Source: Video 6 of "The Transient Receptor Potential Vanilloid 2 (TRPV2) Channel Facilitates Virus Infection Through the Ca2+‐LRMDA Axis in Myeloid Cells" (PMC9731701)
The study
The authors delete TRPV2 in mouse myeloid cells (Lyz2-Cre; Trpv2fl/fl), put back normal or mutant channels, and test what calcium permeability of these channels does in virus attachment and entry.

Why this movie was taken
It belongs to a set of live films of SV40 on bone marrow-derived dendritic cells (BMDCs) with different channels. The caption gives only the number; from the order in the text, this is probably a TRPV2-knockout BMDC given TRPV1 D646N/E648/651Q, a TRPV1 mutant without calcium permeability. The frames do not print the genotype, so this is not certain. Green: CellMask Green, a plasma membrane stain. Red: near-infrared quantum dots packed inside SV40 particles. In the matching figure, arrows mark SV40 particles; the red arrow here probably does the same. Live high-sensitivity structured illumination microscopy (HiS-SIM), 37 °C. One panel; printed clock 0 to 30 min, 31 frames, so about 1 min apart. No scale bar visible in the frames seen.

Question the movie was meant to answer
Where is the marked virus particle relative to the cell membrane over time, and does its position change?

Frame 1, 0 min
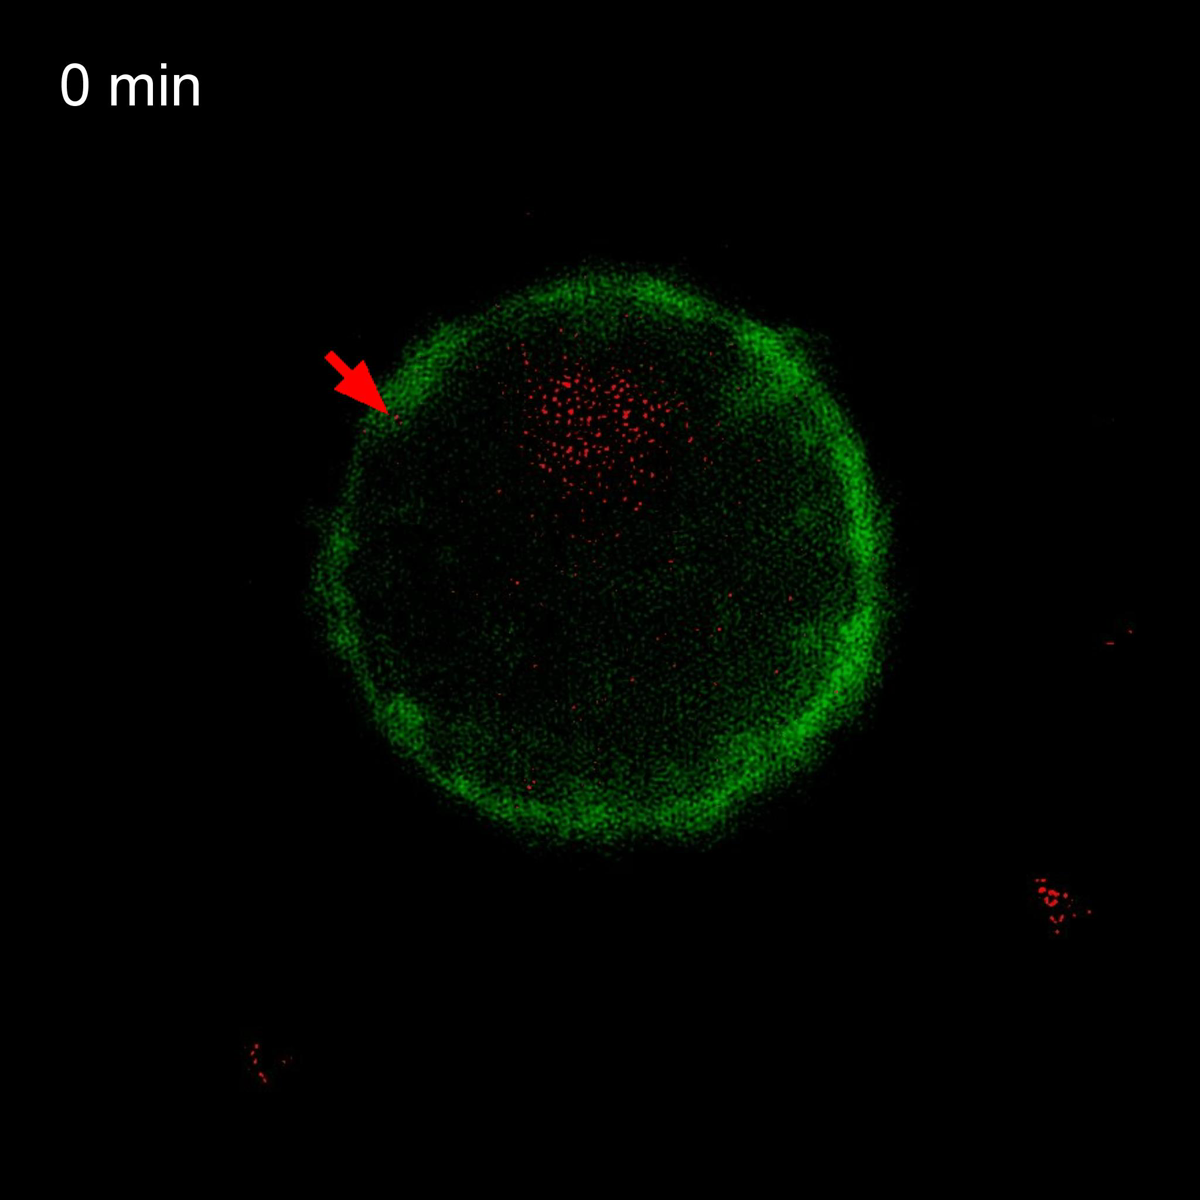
A dendritic cell samples its surroundings by endocytosis, and here it meets SV40, a small non-enveloped virus. In other cells, SV40's capsid protein VP1 binds the ganglioside GM1, the membrane curves around the particle, and the resulting vesicle carries it through endosomes to the ER. TRPV2 is a cation channel that can pass calcium, a signal able to alter membrane and cortical mechanics. This cell probably lacks TRPV2 and carries a TRPV1 mutant that does not conduct calcium, so the film asks whether a virus at the surface can still move inward without that calcium route.

At the start the cell is rounded, with a continuous CellMask rim and little internal membrane signal. The arrowed quantum-dot signal, a tiny punctum or two, lies at the rim's inner edge. It is probably attached virus, but at this resolution it could also sit just beneath the membrane. A dense group of puncta already lies within the cell outline: perhaps virus taken up earlier, or an aggregate above or below the focal plane that the SIM reconstruction has broken into dots. Other clusters lie away from the cell, apparently unbound. Time zero therefore may not be first contact, and only the marked particle's later position can show whether it enters.

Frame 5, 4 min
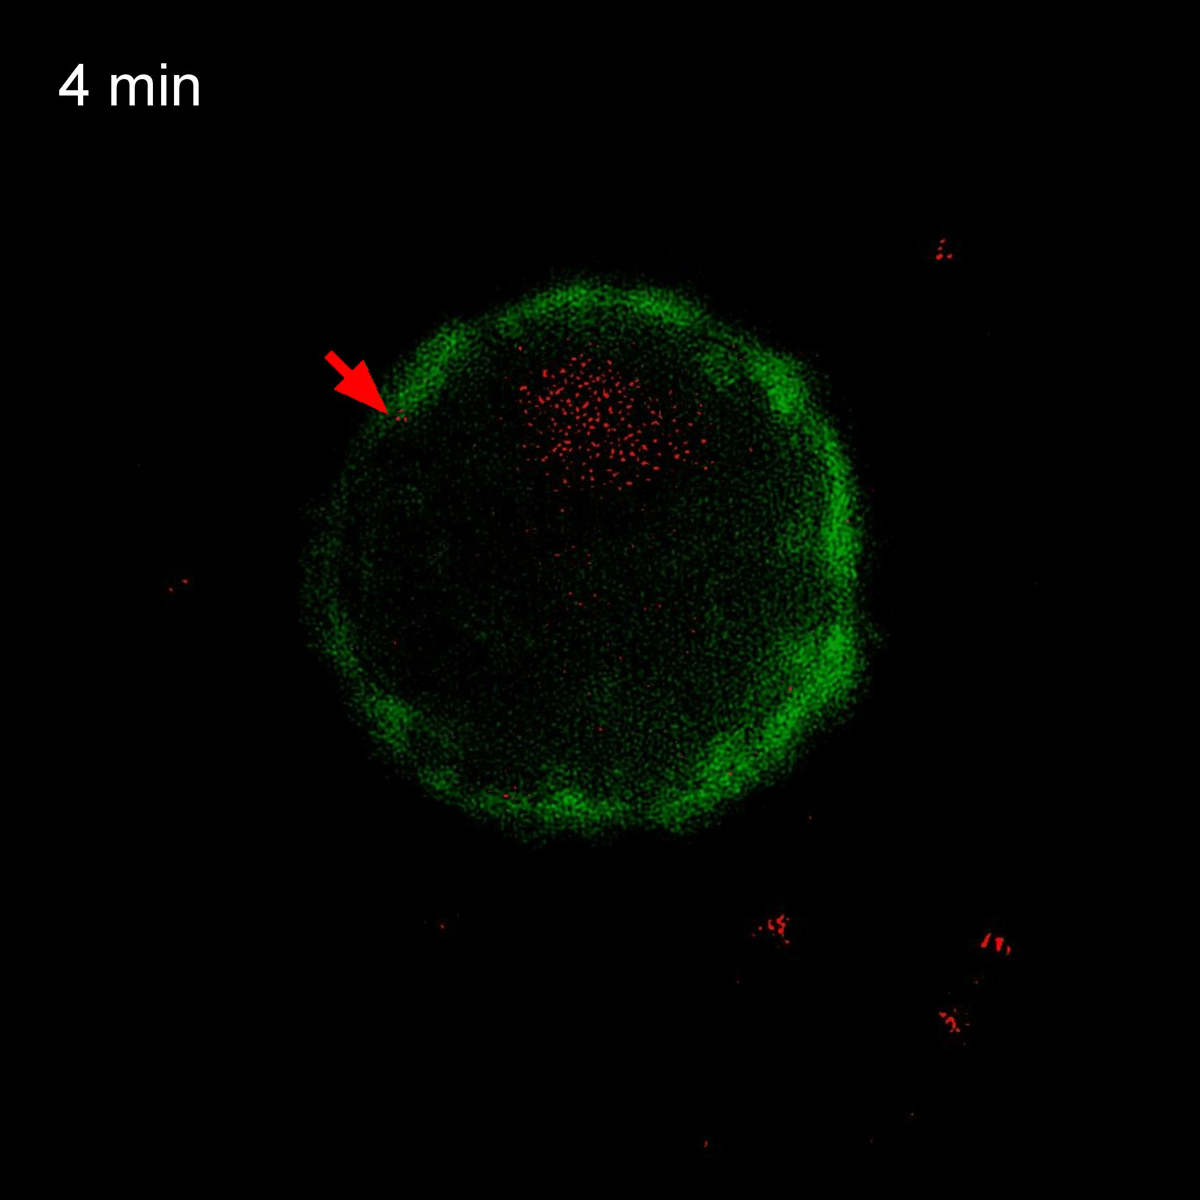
The marked SV40 stays tethered at the cell's edge rather than travelling inward. Its signal shifts slightly toward the cell's interior by 2 min and back by 4 min, but the thick CellMask patch beside it makes the same excursion, so this is the cell edge moving with its virus, not a step of entry. Virus clusters outside the cell appear at new sites and vanish from minute to minute, as expected of particles drifting in the medium, so the marked one is held by something, probably VP1 bound to GM1. In other cells, bound SV40 is soon confined and can wait many minutes before entering, so four minutes cannot separate blocked uptake from slow uptake. A second signal near the lower rim, brightest at 3 min, also stays close to the edge.

The dense group keeps its place too, so it is probably attached to or inside the cell. Its individual dots rearrange between frames, which could be vesicle movement or SIM reconstruction of blurred signal. The outline tightens by about 2% in diameter in the first minute while the stain dims, perhaps a small focus change, and by 4 min the whole cell has begun to drift toward the marked side.

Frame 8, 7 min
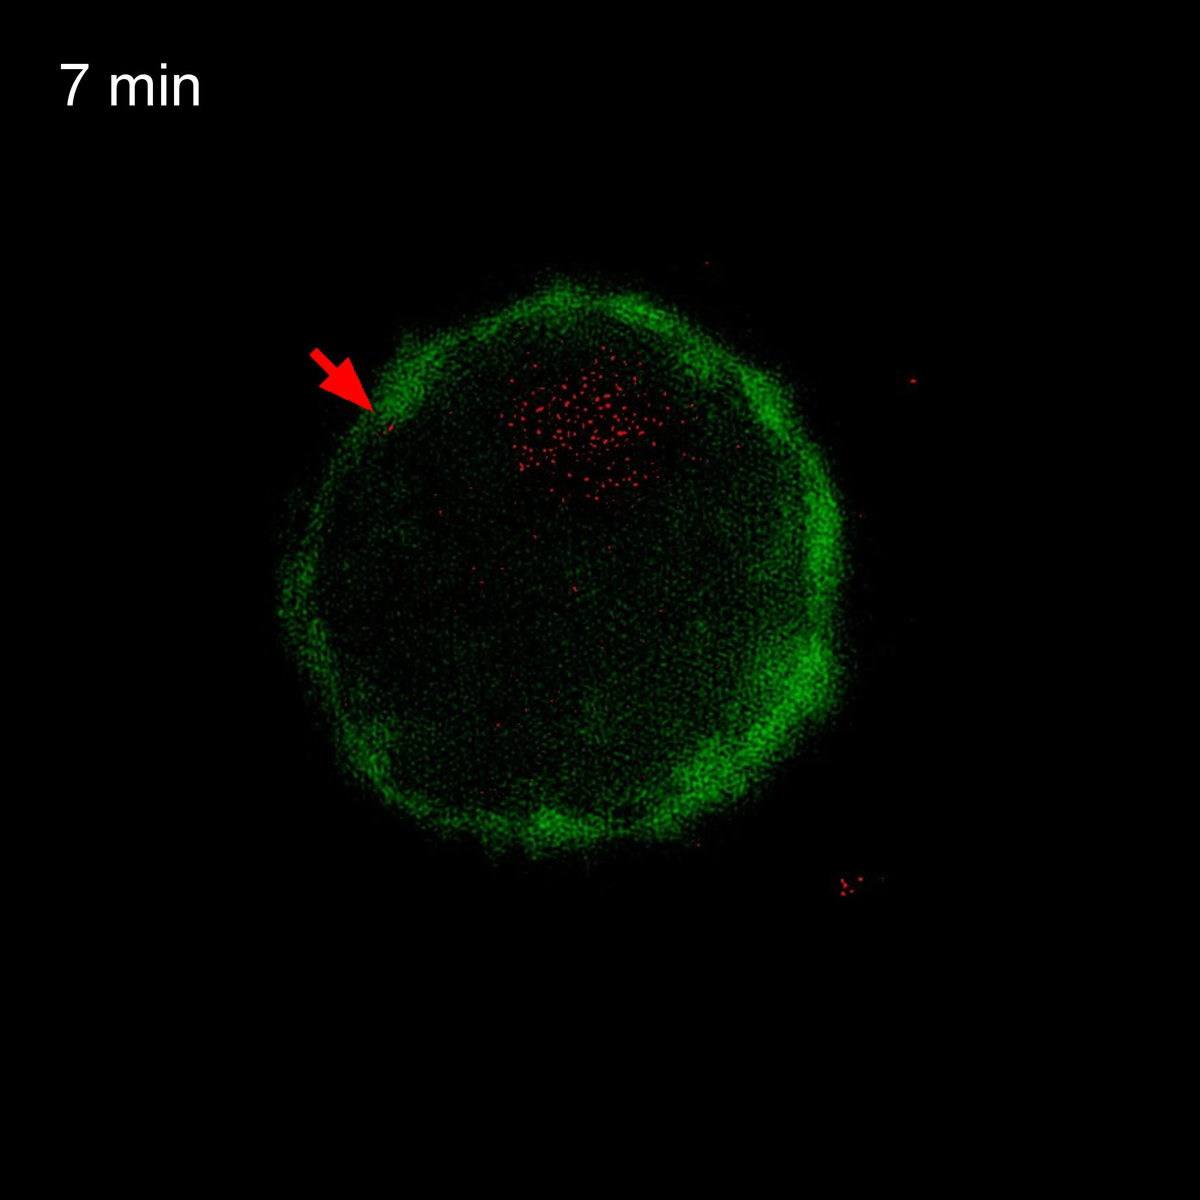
The marked SV40 is still held at the cell's edge, and it keeps moving with the cell. The whole dendritic cell has drifted sideways, toward the marked side, in every one of these three minutes, by nearly a tenth of its radius in all, and in the last minute it also slides along the virus-bearing flank. The marked punctum shifts with its stretch of rim, staying just inside it next to the same thick CellMask patch. This co-movement favours attachment to the membrane or cortex over a chance overlap, but it would also fit a vesicle trapped just beneath the membrane. No inward run is visible.

A large virus cluster appears just outside the opposite flank at 5 min and is gone a minute later, so coming near the surface does not guarantee capture. The second edge signal has shrunk to a single small dot by 5 min and is faint afterwards. It may have left the focal plane, so it is weak evidence for stable binding. The dense group follows the cell until 6 min but lags behind by 7 min, without dispersing, so it is probably less tightly coupled to the cell edge than the marked virus is.

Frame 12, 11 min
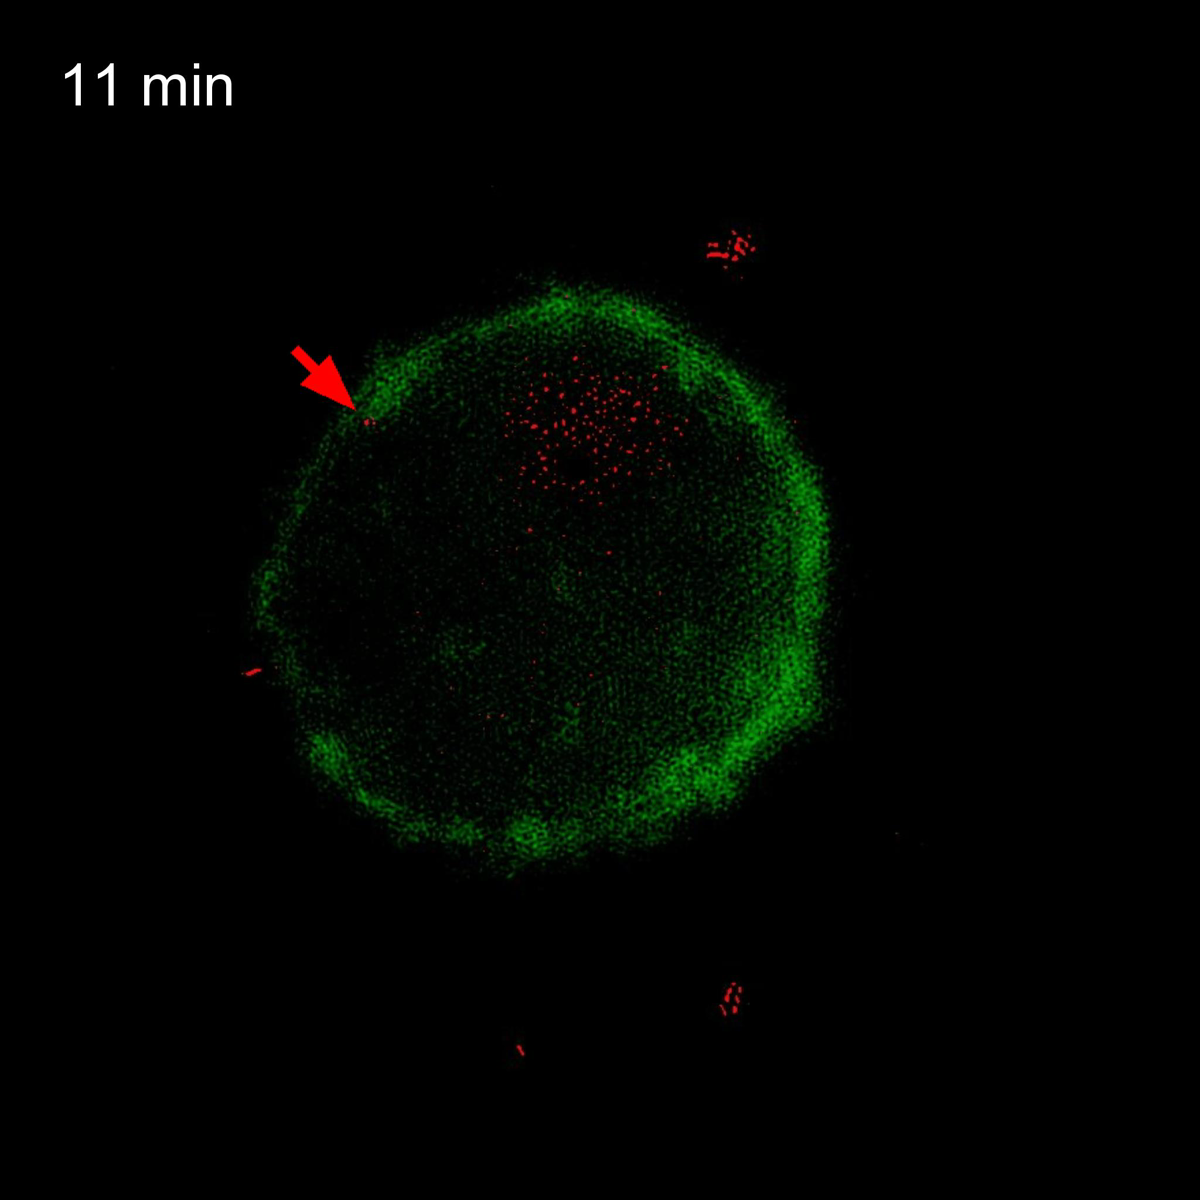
The marked SV40 still has not moved inward: over these four minutes its punctum shifts outward with the rim, remaining just inside the CellMask edge beside the same thick patch. The dendritic cell's near flank bulges outward further than its opposite flank shifts, so the cell edge deforms and carries the particle along. A persistent link to membrane or cortex fits this better than a free cytoplasmic vesicle. Eleven minutes without a visible inward step is consistent with arrested entry, but slow uptake remains possible.

The dense group again hardly shifts while that flank advances. It is probably not coupled to this stretch of rim, and could lie deeper inside or at another focal level.

Faint CellMask patches recur inside the cell, perhaps internalized membrane. If so, some endocytosis continues without carrying the marked virus inward. A virus cluster seen beside the rim at 9 min is not retained there, so brief proximity again does not mean binding.

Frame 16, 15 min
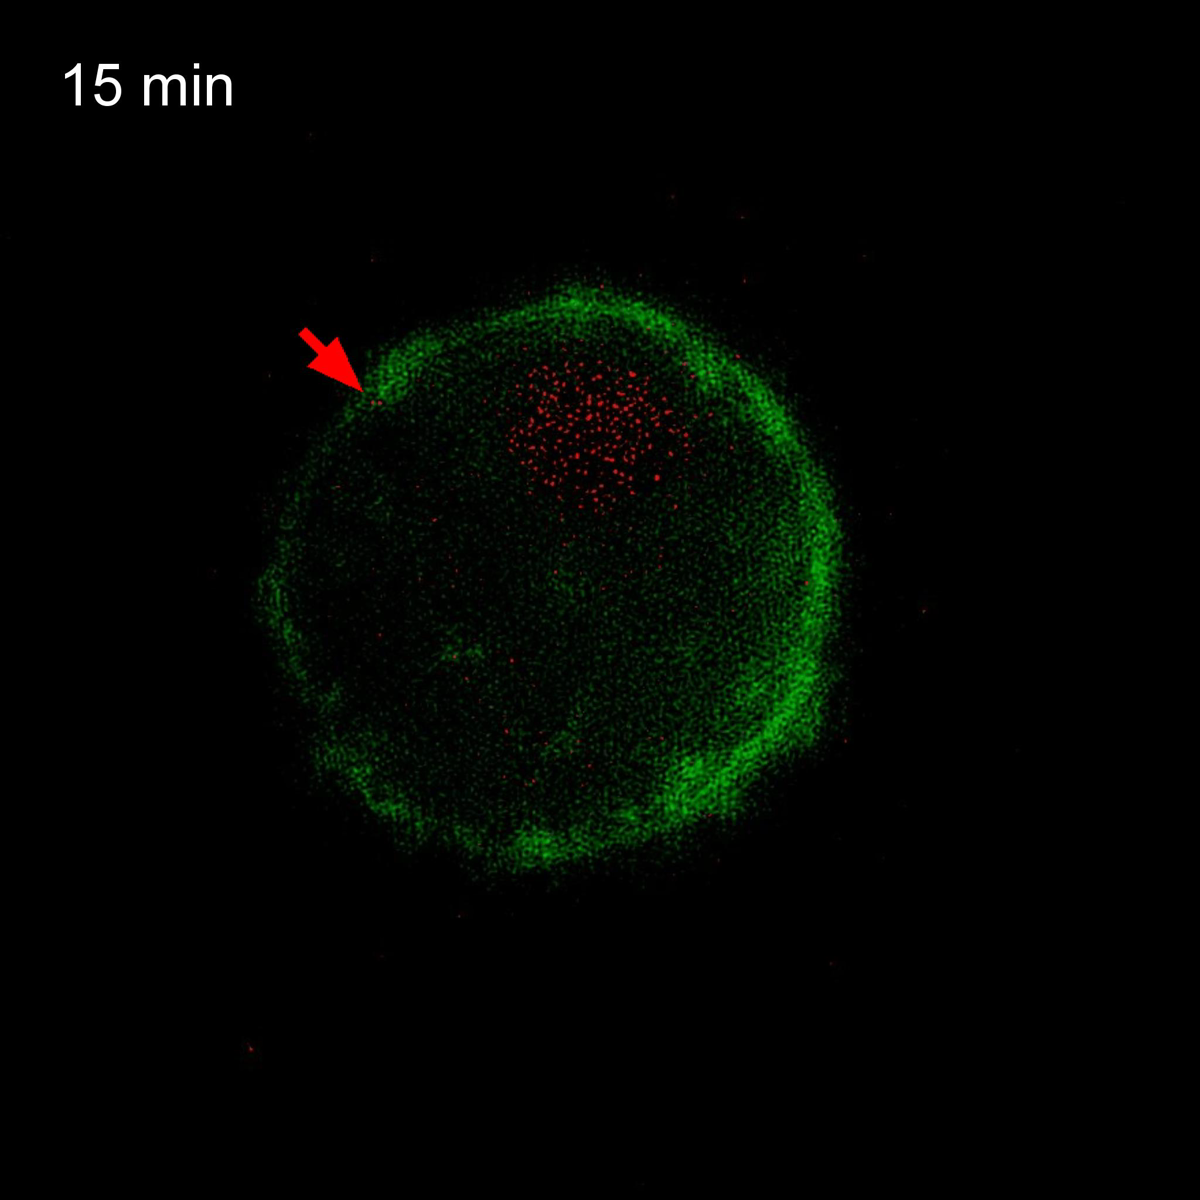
The marked SV40 is still at the dendritic cell's edge at 15 min. Its paired puncta fade almost to nothing at 14 min but reappear at the same place beside the thick CellMask patch, with no inward step. Virus and patch creep slightly outward and along the rim together, more than the cell as a whole shifts, so both probably ride on the same piece of membrane or cortex. The cell surface is therefore moving while the particle stays outside the endocytic route, or waits just beneath the membrane, where this film cannot tell the difference.

The virus clusters in the medium come and go and none joins the rim. The dense group stays put; its dots thin out and then seem to multiply at 15 min, but faint dots brighten everywhere then, so this is probably display scaling, not new uptake.

One internal CellMask patch stays in place throughout, so my earlier suggestion of ongoing endocytosis is weak; it may be a membrane fold.

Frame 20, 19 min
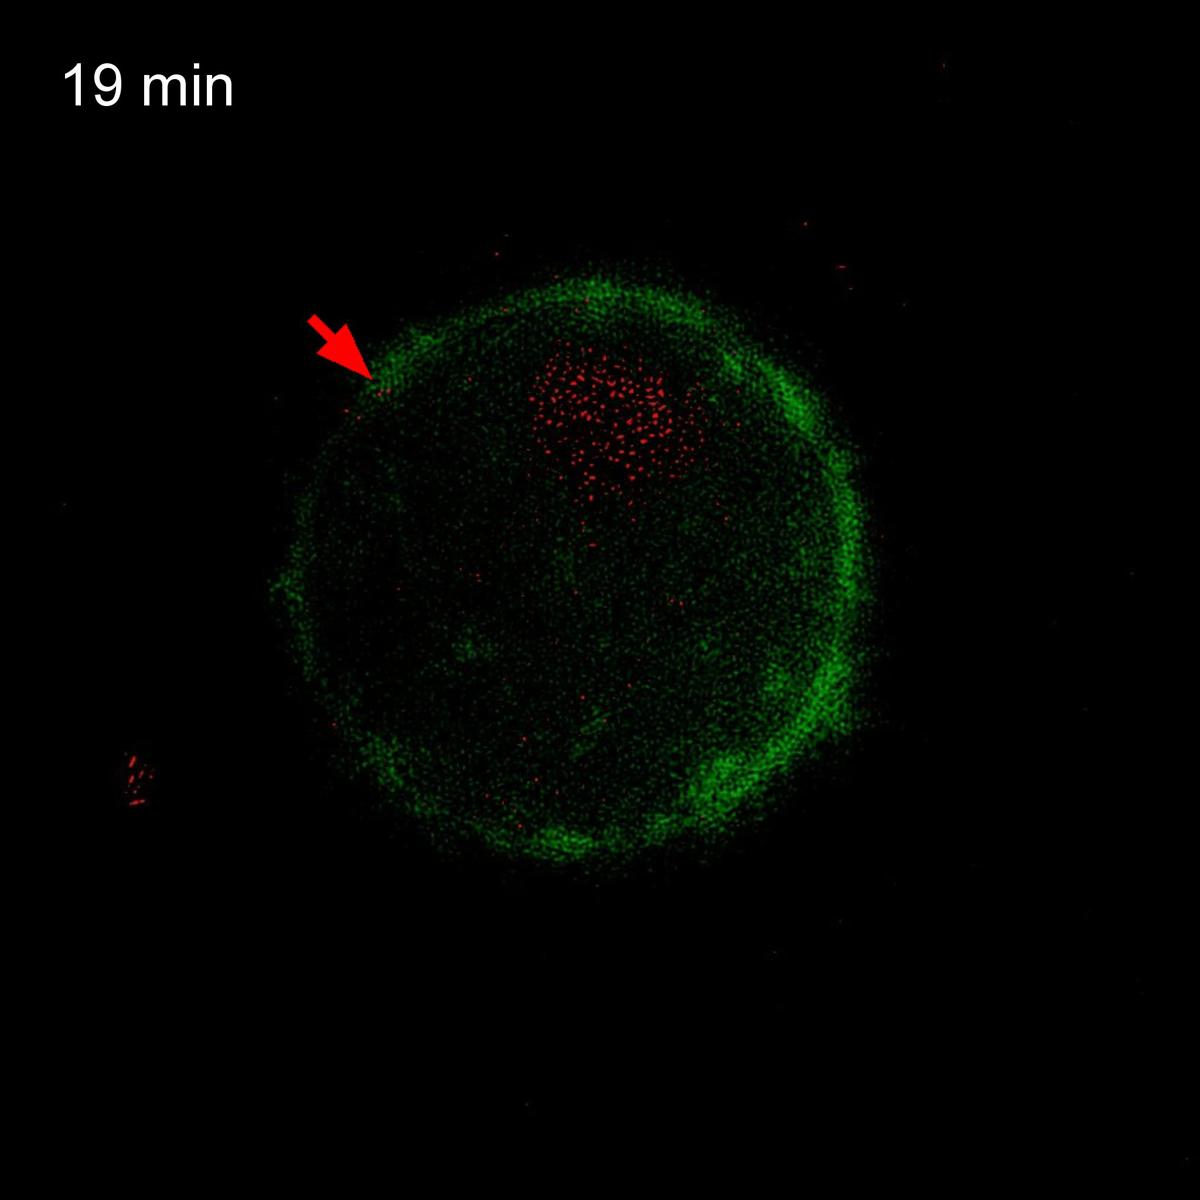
The marked SV40 is still held at the dendritic cell's edge at 19 min. The cell drifts gradually away from the marked side, yet the puncta stay just inside the rim at the end of the same CellMask patch. Virus and patch shift sideways less than the cell body, so that stretch of membrane probably yields as the cell moves. Relative to the cell's centre the particle has gone no deeper, so the film still fits blocked entry or a long wait at or just under the membrane. The signal brightens at 17 min, and extra dots lie along the rim at 19 min, too briefly to call a new arrival.

The dense group now travels with the cell body, so my 11 min doubt went too far: it is probably attached or internal, at unknown depth. Clusters drifting in the medium show the same dotted texture, which favours SIM reconstruction over many separate vesicles. One passes near the rim at 18 min without visibly being captured.

